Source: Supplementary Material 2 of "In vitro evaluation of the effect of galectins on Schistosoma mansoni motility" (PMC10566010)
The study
The authors test whether galectins, a family of sugar-binding proteins, act directly on the parasitic trematode Schistosoma mansoni. Adult worms (Puerto Rican strain) were recovered from infected mice about eight weeks after infection and kept in vitro, one adult pair per well of a 24-well plate, in serum-free RPMI-1640 medium.

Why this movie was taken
It is one of seven videos from the motility assay. Wells received recombinant mouse galectin-1, -2 or -3 (10 µM), PBS, the antischistosomal drug praziquantel (10 or 100 µM) or its solvent DMSO, for 24 h at 37 °C with 5% CO2, and were then filmed under a stereo microscope. The file carries no label, so which of these treatments is shown is unsure. Single panel, transmitted light, no fluorescent marker; the worm appears dark on a pale background. Frame interval, playback speed and scale are not given.

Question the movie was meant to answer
What are the posture and movement of the adult worms after this treatment?

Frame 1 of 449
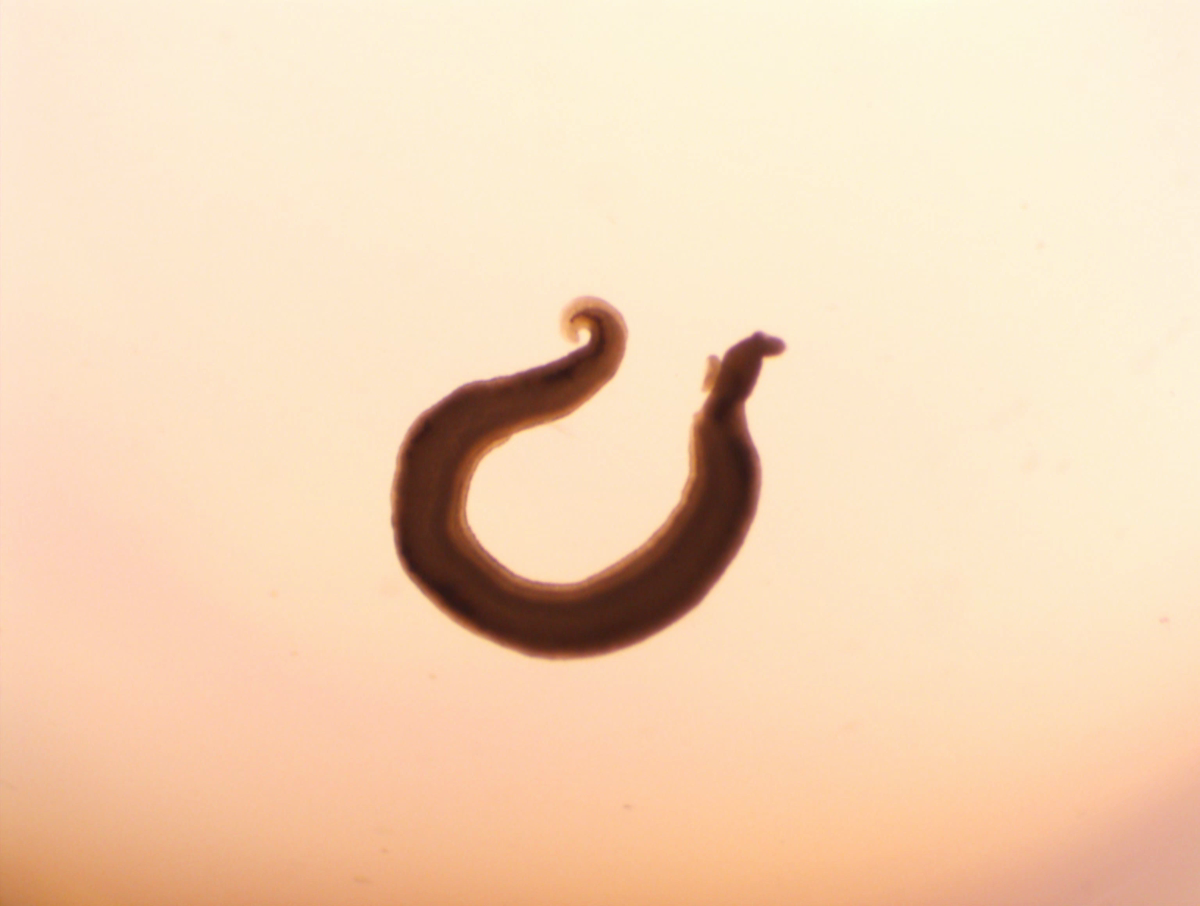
The animal is an adult *Schistosoma mansoni*, almost certainly a male: a stout body widens behind a narrow forebody, which appears to carry an oral sucker at its tip and a ventral sucker projecting from the inner side of the curve. In males, the body's lateral edges fold ventrally into the gynaecophoric canal that holds the female. The paler rim along the concave side is probably one of these folds; no female can be distinguished, so she may be hidden in the canal or out of view.

Schistosomes move by working circular, longitudinal and dorsoventral muscles against a soft, fluid-rich body, under nervous control, while the suckers grip the vein wall. Their outer surface is a syncytial tegument rich in glycans, which galectins could bind. The assay asks whether such binding disturbs movement, compared with praziquantel, known from other work to open a calcium-permeable TRPM channel and cause spastic paralysis (PMC6901322).

Here the worm's trunk holds a ventrally closed C, which greater ventral than dorsal muscle shortening would produce. The hind tip is hooked tightly and the forebody tip bent sharply, but both curl the other way, toward the convex, presumably dorsal, side, so they need local dorsal tone, a twist or a built-in shape. One frame cannot separate a passing bend from sustained contraction. The outline looks intact, without obvious blebbing at this resolution; viability and treatment remain undetermined.

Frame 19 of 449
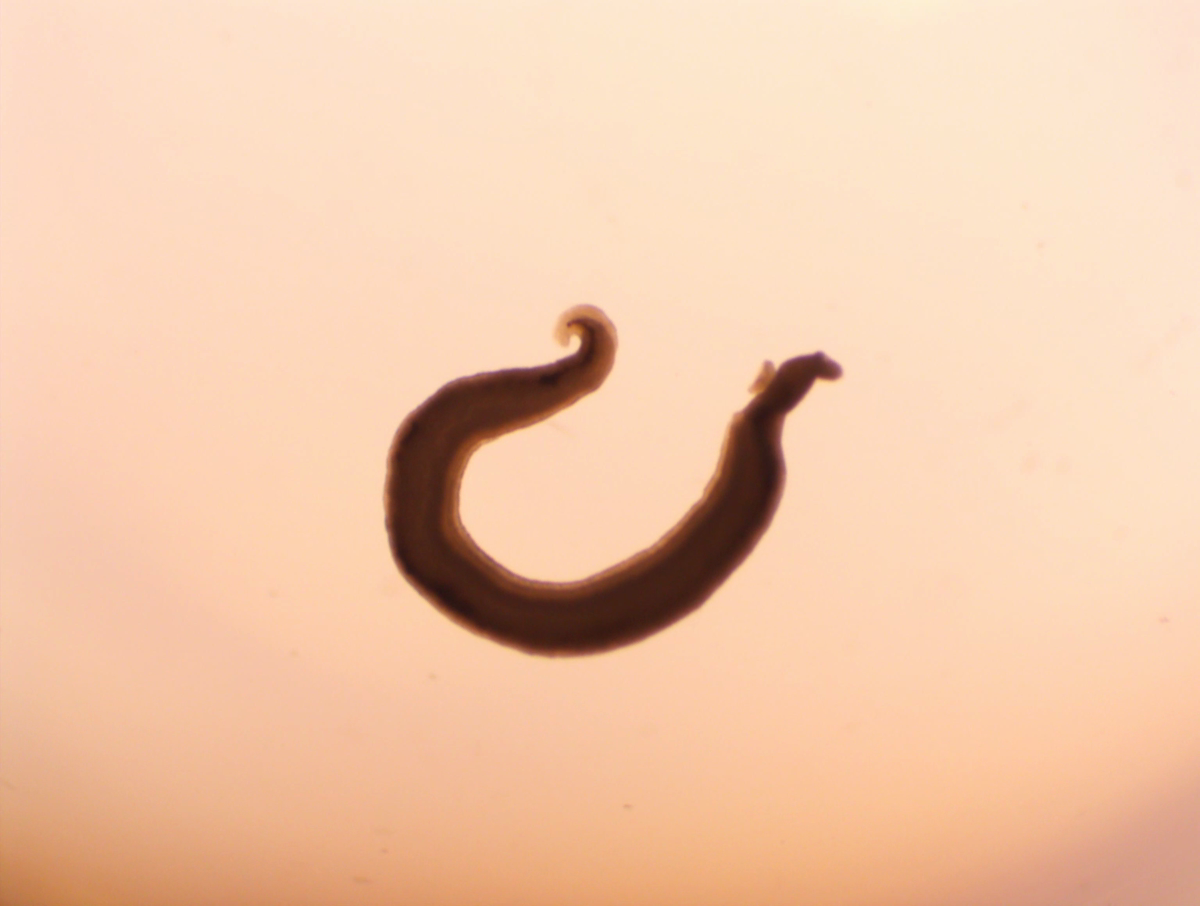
The worm is alive enough to change its shape: its front half is swinging steadily outward, opening the C, so it is not completely paralysed. The forebody, with the probable ventral sucker, moves away from the hind end, and its tip bends a little further over, while the rear bend barely changes and the hind tip stays curled. Because the particles around it stay put, this is a change in the animal's posture and not stage drift.

Ventral longitudinal fibres in the front half are probably easing while dorsal ones shorten, with the fluid-rich body transmitting the force; passive recoil after a contraction could contribute. The unequal change from front to back suggests regional muscle control, though sustained tone could also hold the rear. This slow bend does not identify the treatment.

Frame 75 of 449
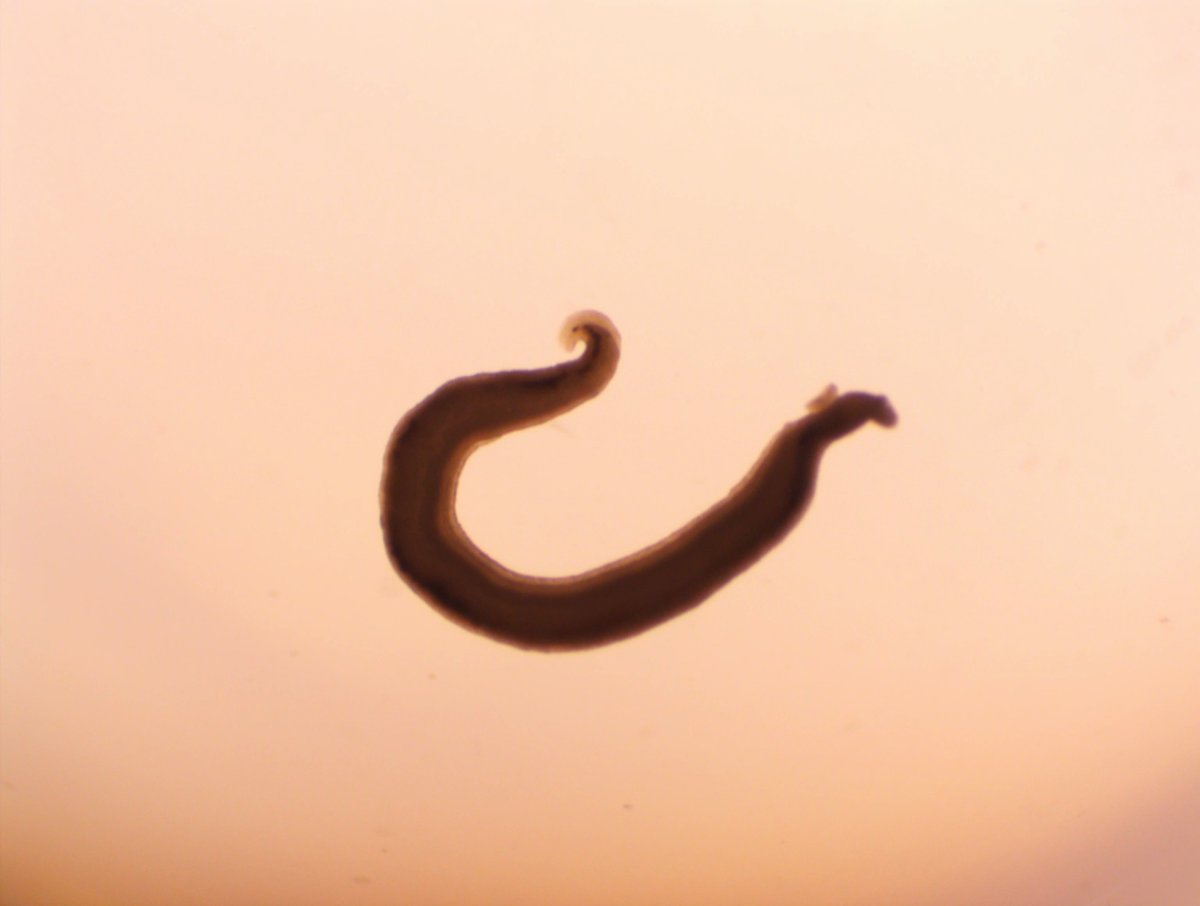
The worm is finishing one slow unbending of its front half, and the movement runs down without reversing. The body behind the forebody swings outward and straightens, quickly at first and then barely creeping, so the C is now wider open. The deep rear bend and tail hook hold almost unchanged, with only a slight shift that could be a passive counter-movement.

The probable ventral sucker rides outward with the forebody, so it is not anchoring the worm, and the swing must come from the body wall. A slowing swing fits muscle shortening that reaches its limit, but it equally fits release of ventral tone followed by elastic recoil against the medium, so I would not read it as firm evidence of coordinated nerve control. No bending wave travels along the body.

The worm remains long, without visible shortening during this interval. That gives no sign of the strong contraction praziquantel causes in other work, but posture alone cannot exclude it.

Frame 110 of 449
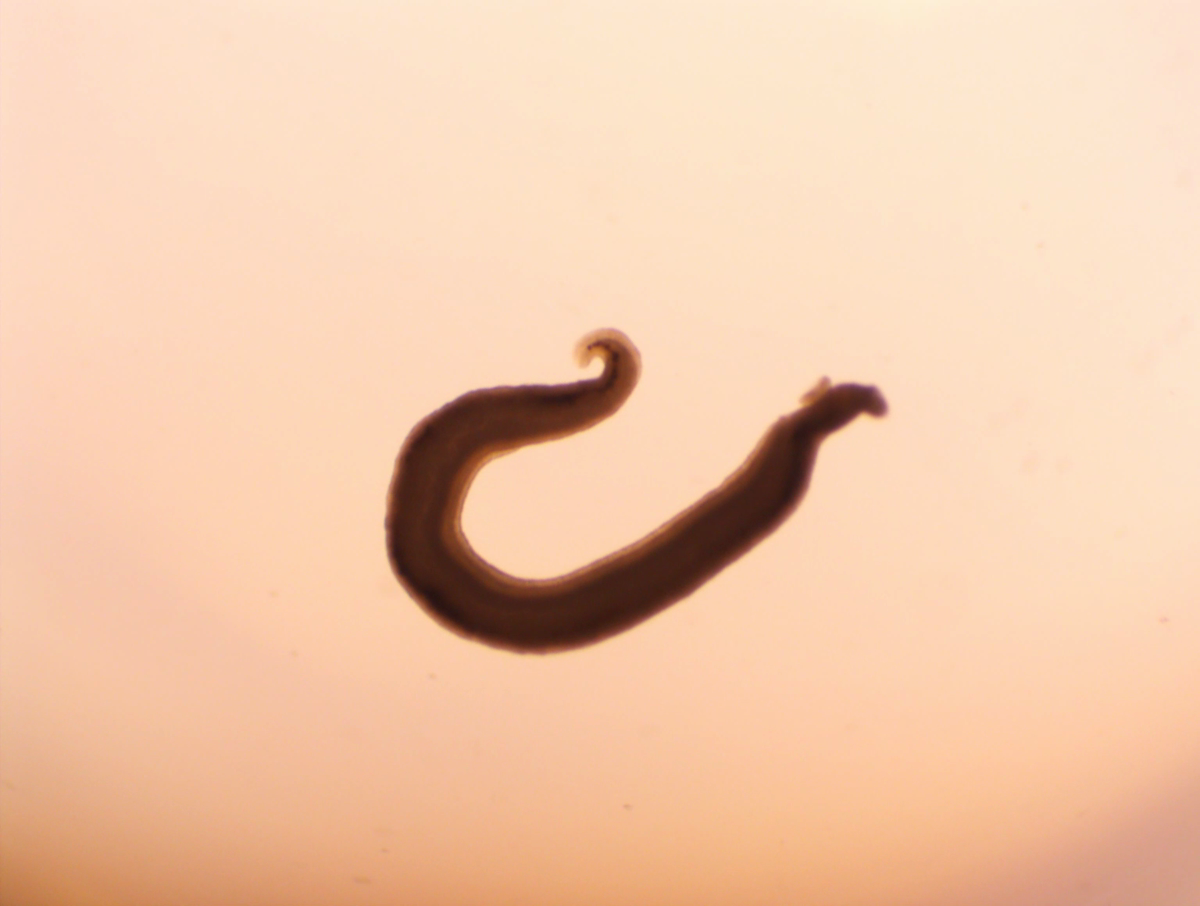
The worm pauses and then begins to close the C again, so its midbody muscles can probably still contract after the earlier opening ran down. The posture barely changes at first. Then the tail hook and the forebody move toward each other, gathering speed late in the interval, and the gap between them narrows. Debris on the dish stays still, so the bend is the worm's own. The front trunk stays fairly straight while curvature increases farther back, and the hook rides along still curled.

The likeliest cause is ventral longitudinal fibres shortening around the midbody. Both ends would swing even if only that region were active, since neither sucker appears anchored. Elastic recoil that had settled would not reverse and speed up unaided, so this favours renewed muscle activity. Whether nerves drive it, or muscle contracts spontaneously, cannot be told.

The rear bend, which earlier looked fixed, is therefore not locked. Complete or rigid paralysis now looks less likely, but treatment remains undetermined.

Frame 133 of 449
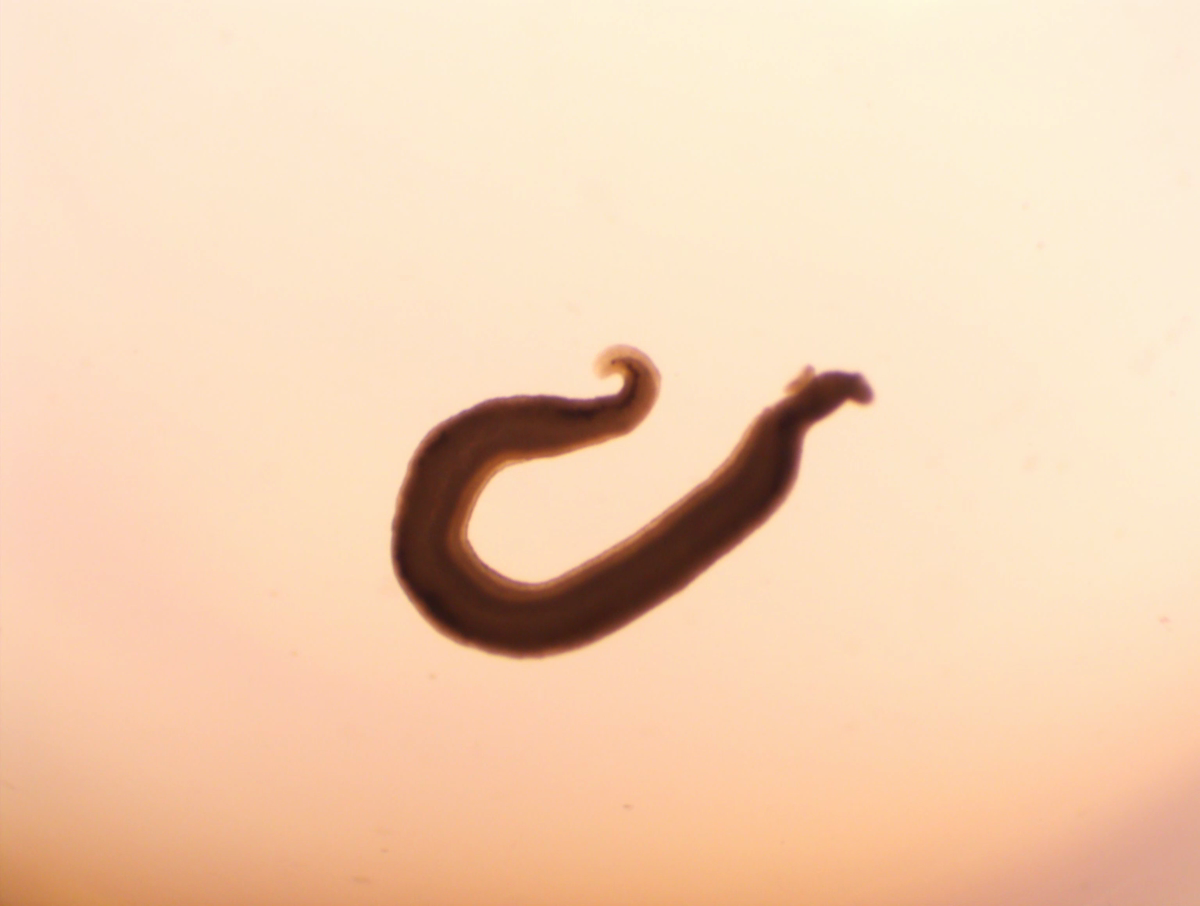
The worm keeps closing its C slowly and in one direction, which strengthens the case for sustained muscle shortening over a brief twitch. The tail hook and the forebody with its probable ventral sucker draw closer from both sides, while the front trunk stays nearly straight. The inner edge of the rear bend tightens, so ventral longitudinal fibres there are probably still shortening, with dorsal fibres yielding. Fluid and tissue pressure in the body would spread this local pull, letting a short active region swing both ends.

The tail acts partly on its own: the dorsal edge just ahead of the hook becomes slightly hollow and the hook appears a little looser, though a small twist could mimic both. No bending wave passes along the trunk, and neither sucker appears to grip.

The trunk does not visibly shorten or thicken, so this is local bending rather than whole-body contraction. Slow, low-amplitude movement could reflect treatment, culture or normal rest; this worm alone cannot distinguish them.

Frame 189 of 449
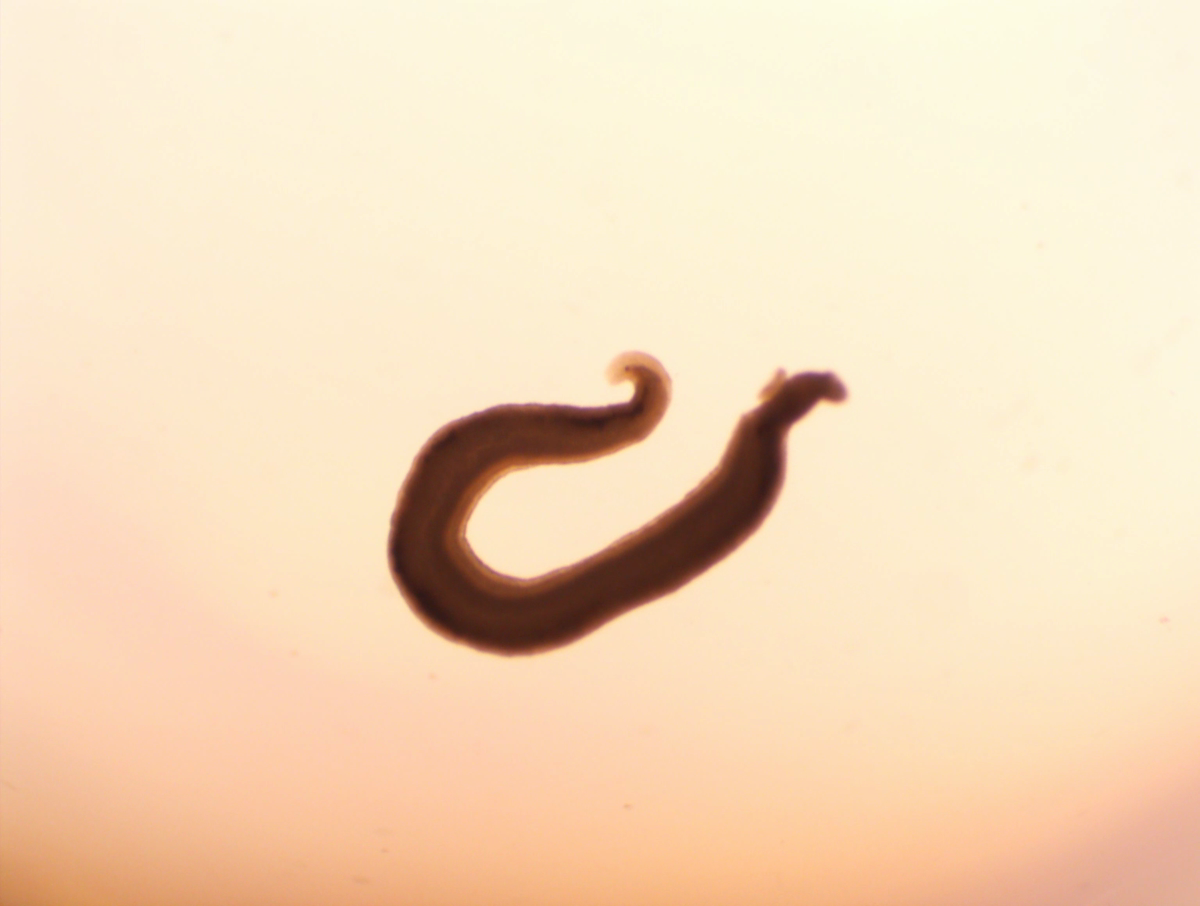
The worm first tightens its rear bend further and then recruits its front trunk, so the work of closing the C passes forward. Through roughly the first two-thirds of the interval the rear bend gains more than ten degrees and carries the tail section toward the front trunk. That tightening then stops and begins to ease, and the tail drifts back slightly. Meanwhile the long-straight front trunk becomes gently S-shaped: its dorsal edge hollows just ahead of the rear bend, while the part behind the forebody curves ventrally and carries the forebody, with its probable ventral sucker, toward the tail hook.

Opposite bends in neighbouring stretches imply that muscle tone differs along the body. Dorsal longitudinal fibres probably shorten at the hollow and ventral ones farther forward; local circular or dorsoventral contraction could also pinch the hollow, and a slight twist could exaggerate it. The hollow mostly deepens in place, so I would not call it a travelling peristaltic wave.

The trunk does not clearly shorten. This regional activity argues further against complete paralysis, but does not reveal the treatment.

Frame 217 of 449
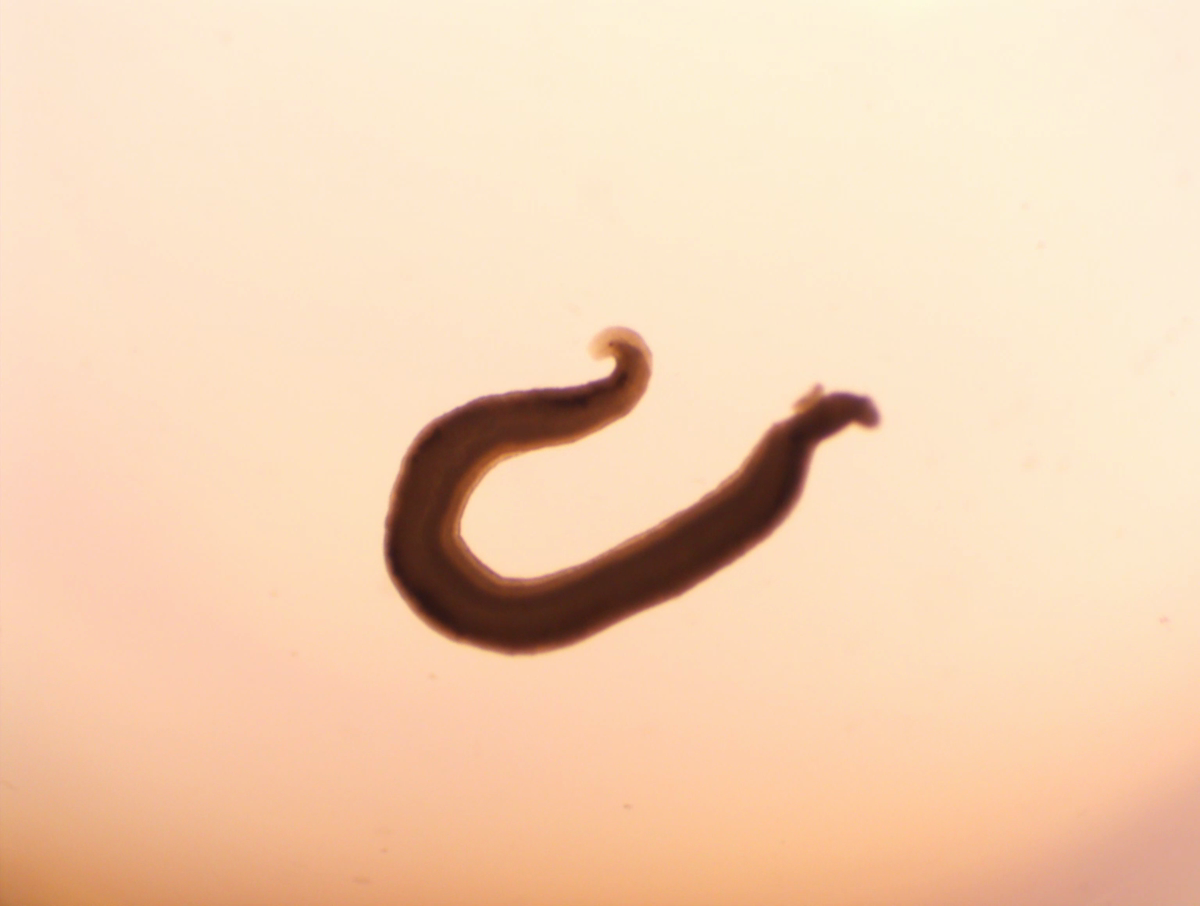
The worm reverses and opens its C again, giving an open-close-open sequence that suggests muscle tone is still rising and falling. The front trunk leads: its S-shape eases, the dorsal hollow flattens, and the forebody with its probable ventral sucker swings away from the tail. The tail section lags, then lifts outward faster late in the interval, carrying its still-curled hook as the hind part of the rear bend unfolds. The front side of that bend hardly changes.

Ventral longitudinal fibres are probably relaxing first in the front trunk and later near the tail. Elastic recoil alone would run down, yet both ends quicken together at the end: the tail several-fold, the forebody to nearly twice its earlier pace. That needs either a further loss of ventral tone or active dorsal shortening. The delay suggests regional control, without showing a wave conducted along the body.

Such reversibility argues against fixed spastic contraction, although the movement stays slow and small, neither sucker visibly anchors, and the treatment remains unresolved.

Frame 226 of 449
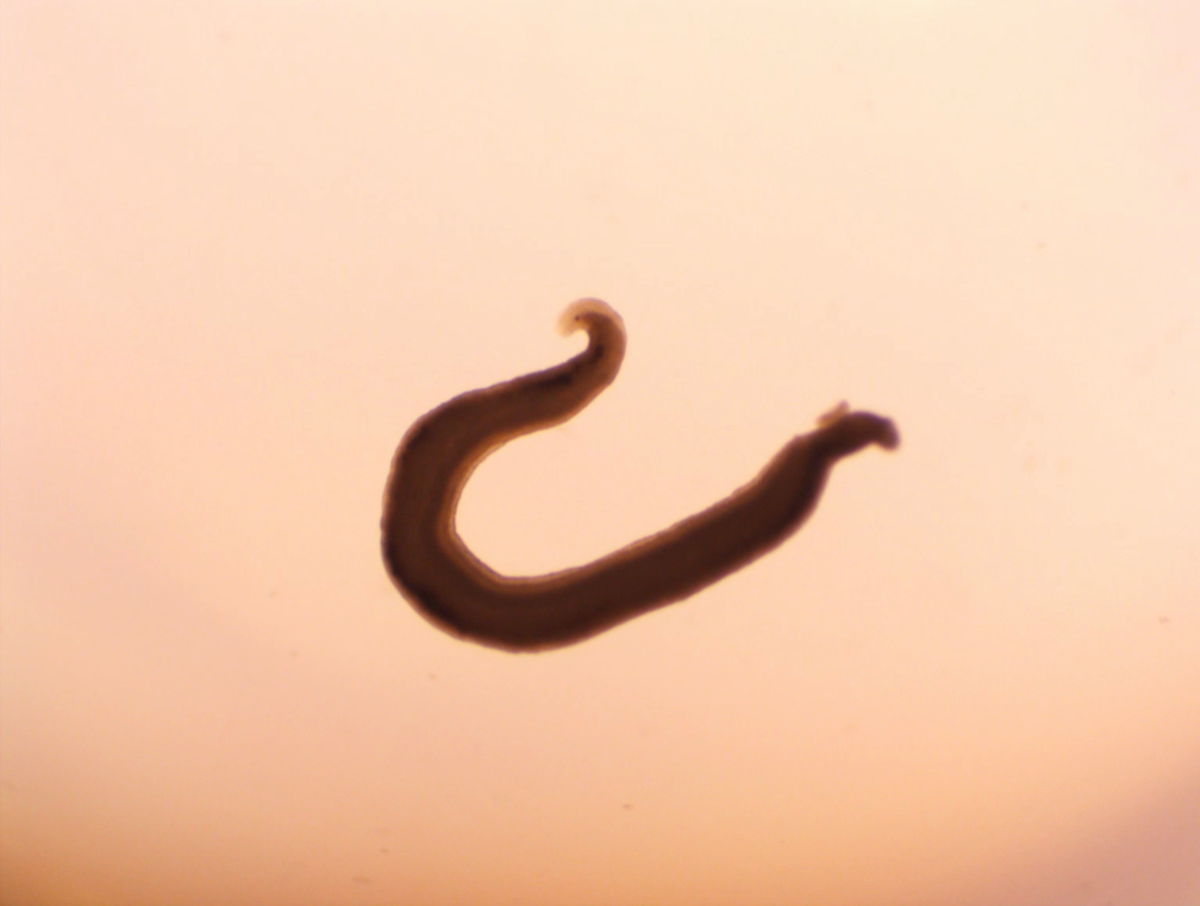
The worm keeps opening its C, now from both ends at once: the tail section and the forebody with its probable ventral sucker swing apart steadily, so the tail's earlier lag has given way to simultaneous movement. The deepest part of the rear bend stays nearly fixed and acts as a pivot. Ventral longitudinal tone is probably falling on either side of it, letting the trunk straighten.

The tail does more than unfold. Its dorsal edge becomes hollow ahead of the hook and the opposite edge bulges, so this stretch curves slightly dorsally. That favours some dorsal longitudinal shortening over ventral release alone, although a twist or built-in curvature could contribute. The hook itself stays curled and mostly rides along.

Neither end visibly slows, unlike the opening that ran down earlier. This fits continuing muscle activity, but steady elastic unloading against the medium remains possible over so short an interval. The treatment is still unresolved.

